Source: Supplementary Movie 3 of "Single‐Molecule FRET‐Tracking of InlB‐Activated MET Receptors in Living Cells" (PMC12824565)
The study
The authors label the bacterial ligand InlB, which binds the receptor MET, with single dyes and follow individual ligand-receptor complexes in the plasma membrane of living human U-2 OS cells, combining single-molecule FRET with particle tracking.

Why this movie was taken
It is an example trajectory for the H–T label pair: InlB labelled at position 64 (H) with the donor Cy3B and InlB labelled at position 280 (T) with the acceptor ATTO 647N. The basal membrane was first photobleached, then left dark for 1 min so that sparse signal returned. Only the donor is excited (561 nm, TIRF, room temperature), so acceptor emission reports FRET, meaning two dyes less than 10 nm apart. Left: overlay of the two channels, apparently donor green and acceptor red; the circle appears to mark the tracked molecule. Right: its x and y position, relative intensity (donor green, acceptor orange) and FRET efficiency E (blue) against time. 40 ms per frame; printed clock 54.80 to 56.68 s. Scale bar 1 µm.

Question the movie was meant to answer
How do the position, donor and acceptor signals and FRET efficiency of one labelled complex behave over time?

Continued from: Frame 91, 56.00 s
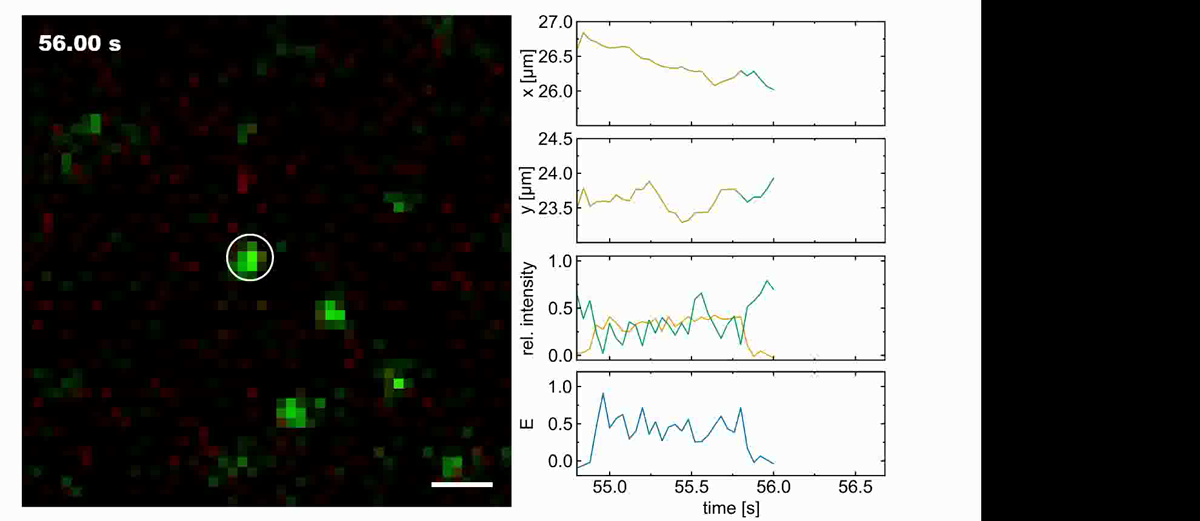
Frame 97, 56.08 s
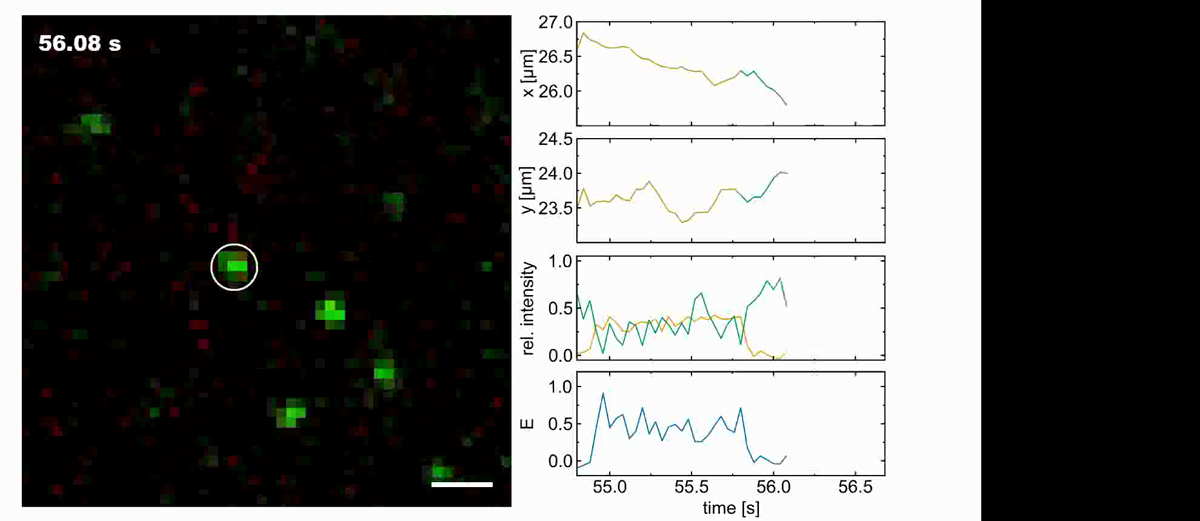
The donor-labelled InlB–MET complex keeps diffusing without energy transfer, now for about 0.24 s. Acceptor stays at zero within noise and E reaches only about 0.06, so this frame shows no dark-state recovery. The longer the loss lasts, the less a brief blink explains it; bleaching and partner departure remain possible.

Donor peaks near 0.8, then returns to about 0.5 with no matching acceptor rise, so the drop is not renewed FRET; one low point cannot say more. Unquenched donor averages about 0.65, against roughly 0.3 during FRET. That halving independently implies E near 0.5, close to the plotted values and to the 0.55 ± 0.09 reported earlier for this label pair in living cells (PMC11531568). It fits one Cy3B quenched by one acceptor.

The complex moves another 0.25 µm, or about 0.6 µm since 55.88 s. This quick stretch could hint at a freed, faster receptor, but similar runs occurred during FRET.

One bright donor-only neighbour shifts roughly 0.2 µm and then nearly holds, while the other two barely move.

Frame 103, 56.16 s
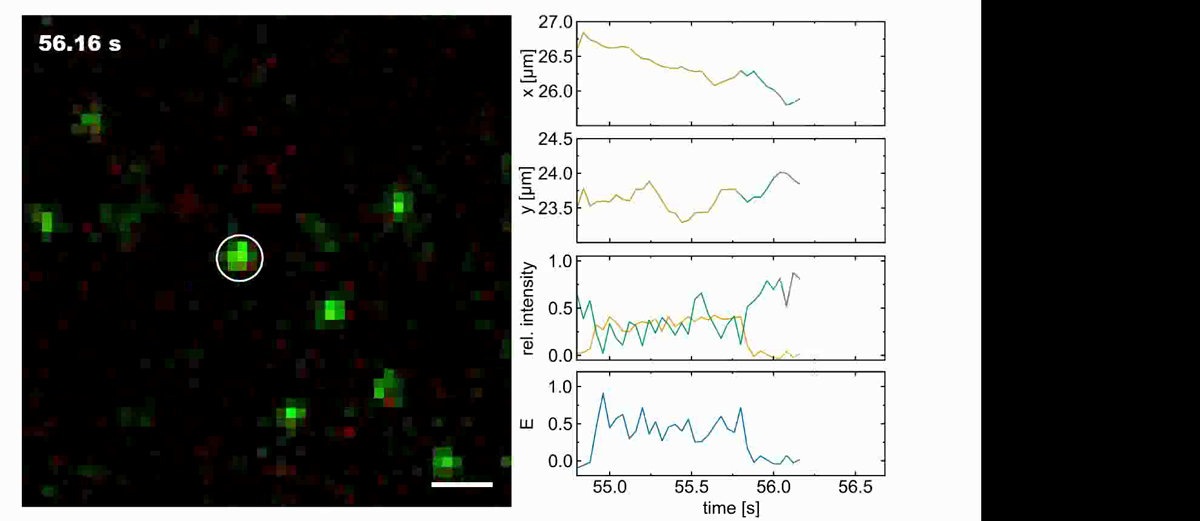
The donor-labelled InlB–MET complex goes on diffusing without energy transfer, now for about 0.32 s. E stays near zero while Cy3B is bright, so any ATTO 647N within range is still dark or its ligand has left.

Donor rebounds from about 0.5 to 0.87, then 0.82, making 56.08 s look like a brief dip in a lasting rise. It now exceeds the pre-FRET level of about 0.6, so lost quenching may not be the whole cause. Membrane closer to the glass, a change around the dye or a second donor could add light. The donor-based E of 0.5 is therefore only rough.

The fast run ends: the complex turns back about 0.2 µm in two steps, as a random walk would, giving no sign of a freed, faster receptor.

One bright neighbour moves about 0.2 µm while two stay put. A donor-labelled ligand appears about 3 µm away, by fresh binding, arrival or dye recovery.

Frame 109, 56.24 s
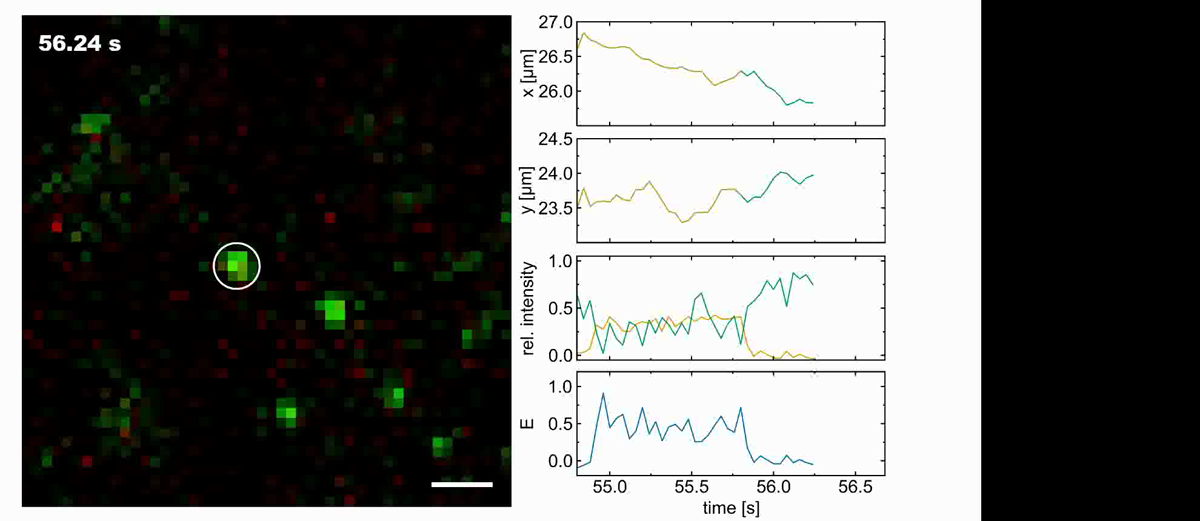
The donor-labelled InlB–MET complex persists without energy transfer, now for about 0.40 s, and slows down again. Acceptor stays at zero within noise and E slips to about −0.05, so no ATTO 647N has recovered or joined within range. Donor holds at 0.75–0.87 for a fourth frame, supporting the lasting rise noted earlier without identifying its cause.

The complex moves only about 0.14 µm over two frames, mostly along y, partly reversing its last turn. Fast and slow stretches have now occurred both with and without FRET, so mobility cannot tell a dimer with a dark acceptor from a receptor whose partner has left.

A donor-labelled neighbour almost 3 µm away dims and broadens at 56.20 s, then is nearly gone. Bleaching partway through an exposure could leave such a dim frame, while the broadening hints at a loosened, faster ligand. Another ligand at a similar distance also vanishes. The two nearest bright neighbours beside and below the complex barely move.

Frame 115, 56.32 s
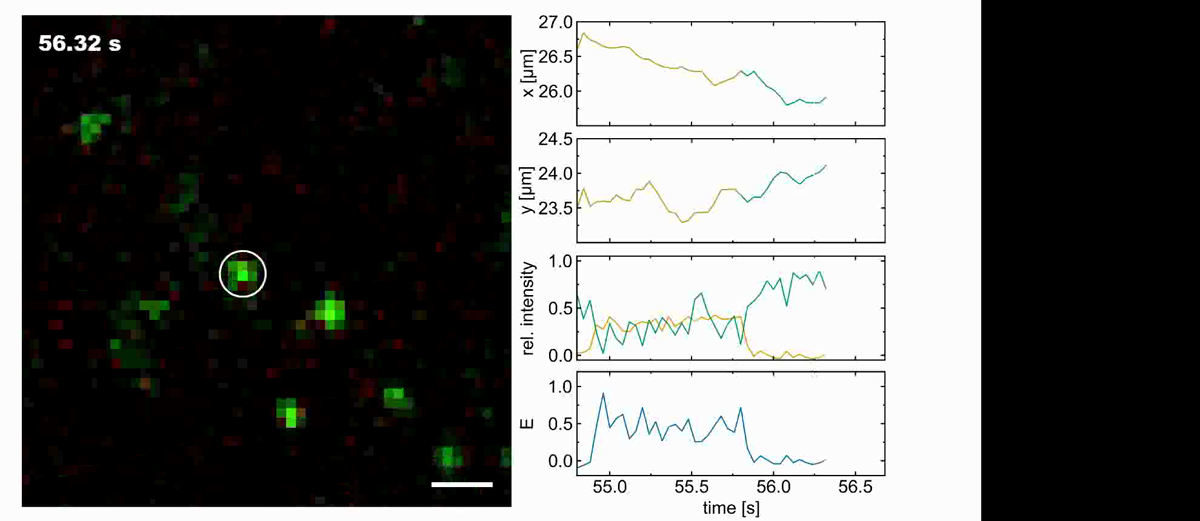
The donor-labelled InlB–MET complex keeps diffusing without energy transfer, now for about 0.48 s. E stays within noise of zero, so no ATTO 647N has recovered or joined within FRET range. The complex moves about 0.17 µm, mostly in the second step, reaching its highest y so far, near 24.1 µm. This modest drift again gives no sign of anchoring or of a faster, freed receptor.

Donor reads about 0.9, then 0.7, extending the bright stretch to six frames around 0.8. A second, equally bright Cy3B should roughly double the pre-FRET level of about 0.6, so that explanation looks less likely than a change around the dye or in height above the glass.

Diffuse donor patches shift between frames, one a streak about 1 µm long. Covering that in 40 ms would be fast for a receptor in the membrane, so these are probably weakly held or free ligands near the surface. The three nearest bright neighbours barely move, while one farther off shifts about 0.2 µm.

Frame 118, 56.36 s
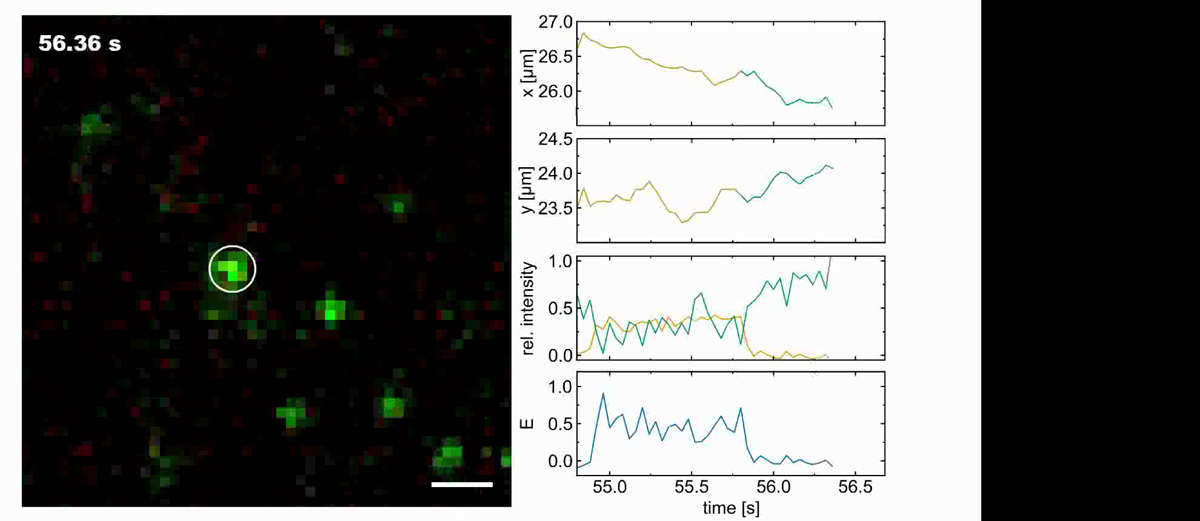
The donor-labelled InlB–MET complex brightens sharply but still transfers no energy, now for about 0.52 s. Donor jumps from about 0.7 to beyond the plotted limit of 1.0, while acceptor stays near zero and E is about −0.07. Even with this extra donor light, no working ATTO 647N shows itself within range.

The two nearest bright neighbours dim in the same frame, so a general rise in illumination is unlikely. A faint donor patch also appears about 0.8 µm away, reaching toward the complex, perhaps a fast, weakly held ligand adding some light. A second donor label is harder to discount than I said last time, because the signal now nears twice the pre-FRET level, but one point cannot establish it.

The complex steps about 0.15 µm back along x with y almost unchanged, still diffusing ordinarily. Most earlier diffuse patches have gone. Almost 3 µm away, a donor spot returns faintly at the very place where one faded by 56.24 s, which fits a held ligand whose Cy3B blinks better than a new arrival.

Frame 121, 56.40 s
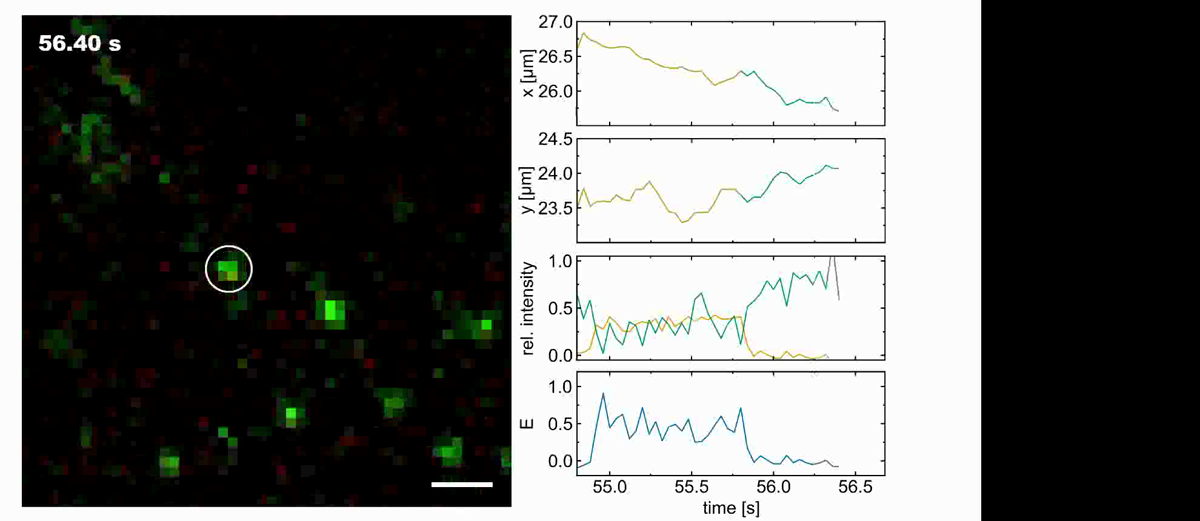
The donor-labelled InlB–MET complex loses its sudden extra brightness and still transfers no energy, now for about 0.56 s. Donor falls back to about 0.6, its level before FRET began, while E stays near −0.08, so renewed quenching cannot explain the drop. The faint donor patch reaching toward the complex has mostly gone too. A fast, weakly held ligand passing nearby therefore fits better than a stably bound second donor, though a brief dye or noise spike remains possible.

The complex barely moves, by less than 0.1 µm. The nearest bright neighbour stays put. The ligand that returned almost 3 µm away nearly vanishes again after one frame, as a blinking dye would. Two donor spots appear 3–4 µm away and diffuse patches spread farther off, which suggests mobile or short-lived ligands, but blinking would look similar.

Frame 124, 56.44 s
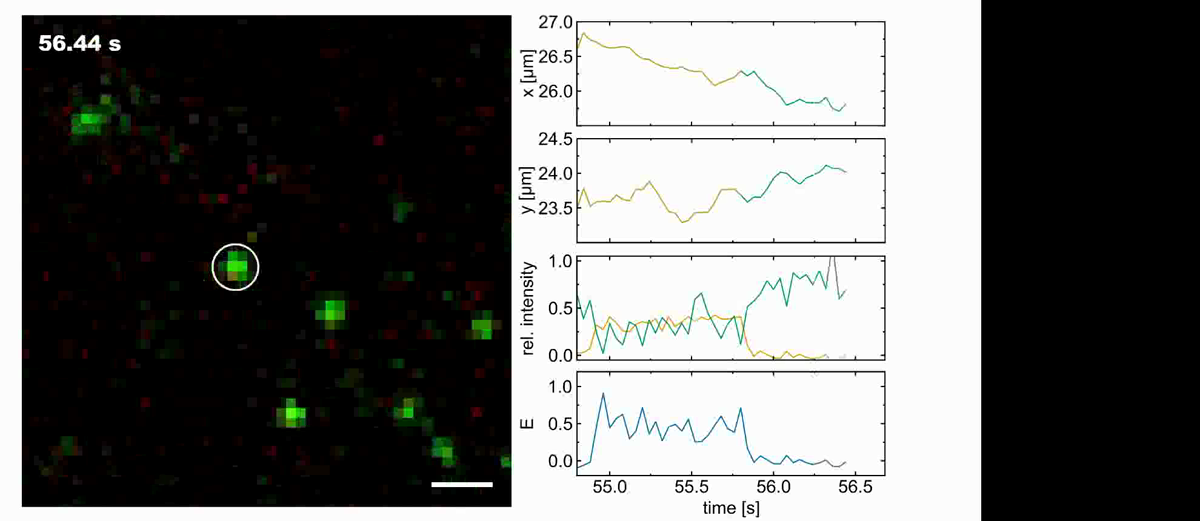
The donor-labelled InlB–MET complex keeps diffusing without energy transfer, now for about 0.60 s. E stays within noise of zero, so no active ATTO 647N is detectable within range. Donor rises only from about 0.6 to 0.7, within its usual flicker. With the spike gone, this fits one stably bound Cy3B better than a lasting second one. The complex steps back about 0.1 µm, mostly along x, and shows no sign of anchoring or release.

More than 3 µm away, a ligand that has stayed at one site since the start brightens about twofold as the diffuse donor patches around it shrink. A mobile ligand may have settled beside it, perhaps by engaging MET, but flicker of the held dye would look the same. Another donor spot at a similar distance vanishes, by bleaching, blinking or departure. The two nearest bright neighbours barely move, while a third shifts about 0.3 µm, as a mobile complex would.

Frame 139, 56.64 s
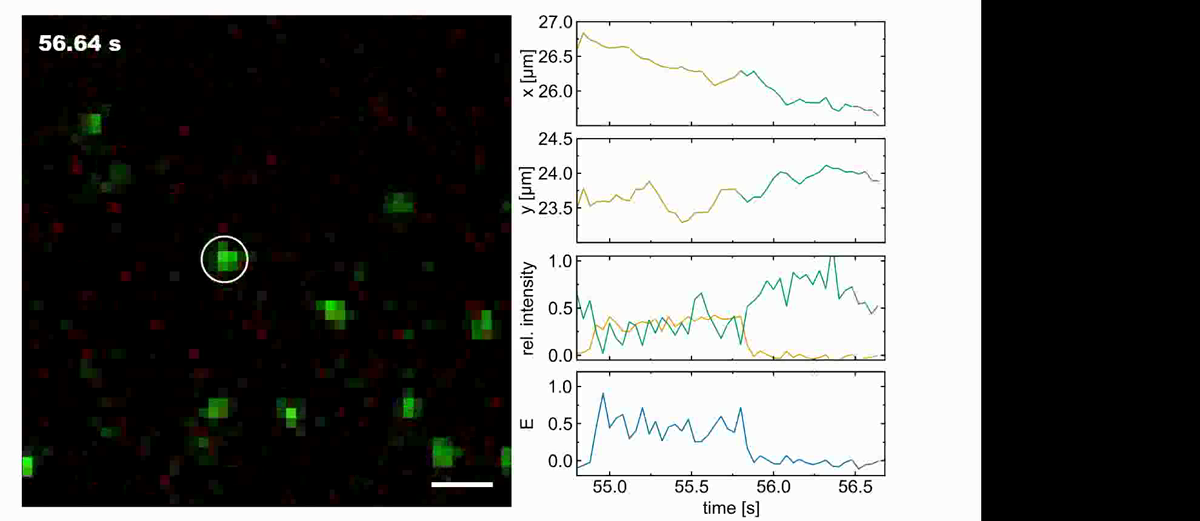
The donor-labelled InlB–MET complex keeps diffusing without energy transfer, now for about 0.80 s. Acceptor stays at zero and E dips to only about −0.1 before returning to zero, so no active ATTO 647N is within range. Donor slides from about 0.7 to 0.45–0.55, near its pre-FRET level, without renewed quenching. The bright stretch around 0.8 was therefore temporary, as changing height above the glass or dye surroundings could produce.

The complex drifts about 0.2 µm over five frames. Since the start it has moved about 1.1 µm net while two nearby ligands have stayed within a few hundredths of a micrometre, so this is its own motion rather than stage drift. Immobile ligands are not the rule, however: a third neighbour has wandered about 1.4 µm. One of the fixed neighbours dims yet persists. A donor-labelled ligand appears about 2.4 µm from the complex, by arrival, binding or dye recovery.

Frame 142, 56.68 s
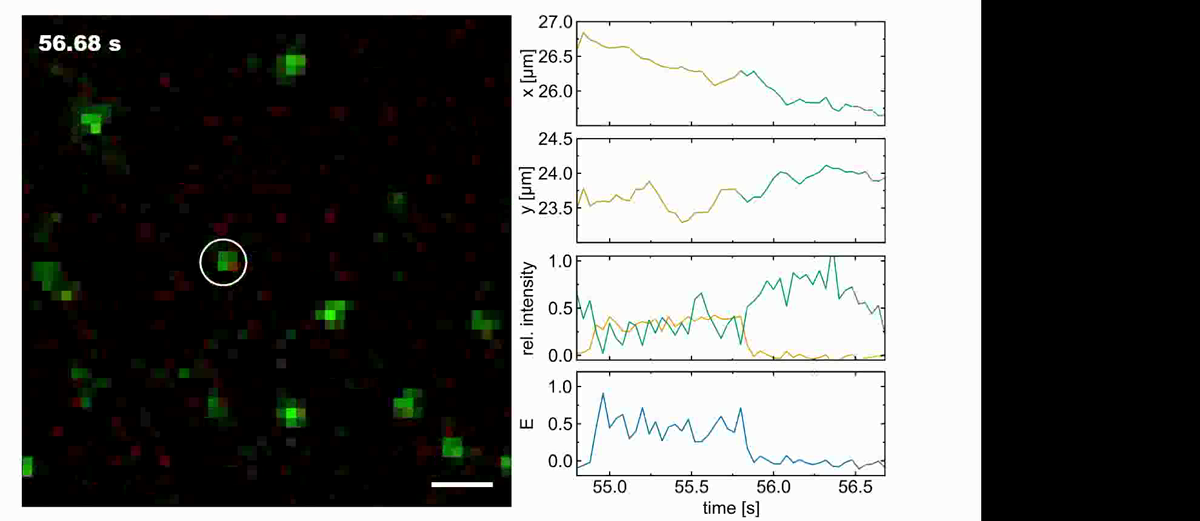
The donor-labelled InlB–MET complex dims sharply without transferring energy, so its label may be starting to fail. Donor drops from about 0.5 to 0.25, as low as during FRET, but acceptor stays at zero and E is near −0.1. An acceptor-coloured pixel beside the spot is therefore probably noise. Bright neighbours persist, making a general illumination drop unlikely. Cy3B may have bleached partway through the exposure, or blinked or moved away from the glass; with the movie ending here, these cannot be separated. The complex shifts less than 0.1 µm.

Two donor-labelled ligands appear about 3 µm away, one compact and one diffuse, while another fades, continuing the rapid turnover.

Overall, the complex goes from donor-only to about 0.9 s of FRET at E near 0.5, then about 0.84 s without recovery, diffusing throughout. The opposed signal changes at both transitions support a probable MET dimer. Lasting loss favours acceptor bleaching over a brief blink, but partner departure remains possible.

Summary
InlB, a *Listeria* surface protein, binds the receptor tyrosine kinase MET. From other work, two ligand-bound receptors can pair in a 2:2 complex that activates signalling (PMC11531568). Here FRET reports a donor-labelled and an acceptor-labelled InlB within 10 nm, a probable MET dimer.

The tracked complex starts donor-only (54.80–54.88 s). By 54.92 s donor falls as acceptor rises, and FRET then persists to 55.80 s, about 0.9 s, with E mostly 0.25–0.7 and a mean of 0.48, compatible with the 0.55 ± 0.09 reported for this pair in living cells (PMC11531568). Both ligands travel together throughout, in fast and slow stretches with reversals. Between 55.80 and 55.84 s acceptor collapses as donor jumps. E then stays near zero to 56.68 s, most simply because ATTO 647N bleached, though a long dark state or partner departure would look the same. The donor-labelled complex keeps diffusing, ending about 1.1 µm from its start, and its donor dims in the last frame. Three donor-dominated neighbours stay in place, so this motion belongs to the complex rather than the stage; a fourth wanders even farther.

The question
The movie answers this clearly for signals and position, but only partly for their molecular cause. The complex moves throughout, with x falling from about 26.6 to 25.7 µm after a first rise to 26.8, and y wandering between about 23.3 and 24.1 µm. Its opposed donor and acceptor changes at 54.88–54.92 s and 55.80–55.84 s mark a switch from no FRET to E near 0.5 and back. The frame at 54.80 s shows the first donor-only state, 55.36 and 55.80 s show FRET, and 56.32 and 56.68 s show its loss. With donor excitation only, the trace cannot separate dimer formation and dissociation from acceptor dye switching. In the paper's other H–T example the acceptor vanishes for about 0.1 s and returns, with donor opposed, so reversible losses do occur. Scatter in E hides any small shape changes: the donor reading swings while acceptor stays steady, and the lowest E, at 55.52–55.60 s, coincides with donor light from a ligand 0.8 µm away. Earlier work with this method picked traces by hand for such opposed changes (PMC11531568), so one example says nothing about how often they occur.

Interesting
1. The complex roams about a micrometre while some neighbours stay put, and its mobility is the same with and without FRET (apparent diffusion coefficient about 0.1 µm²/s in both). This fits InlB-bound MET in HeLa cells, which averages 0.085 µm²/s with about 23% immobile (PMC5586345). In the paper's three other example movies, however, the complex moves more after FRET ends than during it. Bleaching alone should not free a receptor, so some of those losses may be partner departure or release from an anchor. I am confident of the contrast, not the cause. Alternating direct excitation of the acceptor over many tracks would test it.

2. After FRET ends, donor climbs to about 0.8, above its initial 0.6, then declines without acceptor signal. The imaged spot changes less than the plot, and the plotted donor tends to run high when other donor light lies close by, so stray light may add to membrane moving nearer the glass or a change around Cy3B. Confidence is moderate for the trend and low for the cause. A membrane reference dye or donor-only controls could help.

3. Diffuse donor patches come and go within a few frames, perhaps weakly held or free InlB. Some brief spots, however, return at exactly the same place, which favours blinking of a held ligand. Confidence in the patches' identity is low. Faster imaging, MET-knockout cells and non-binding InlB would separate these.

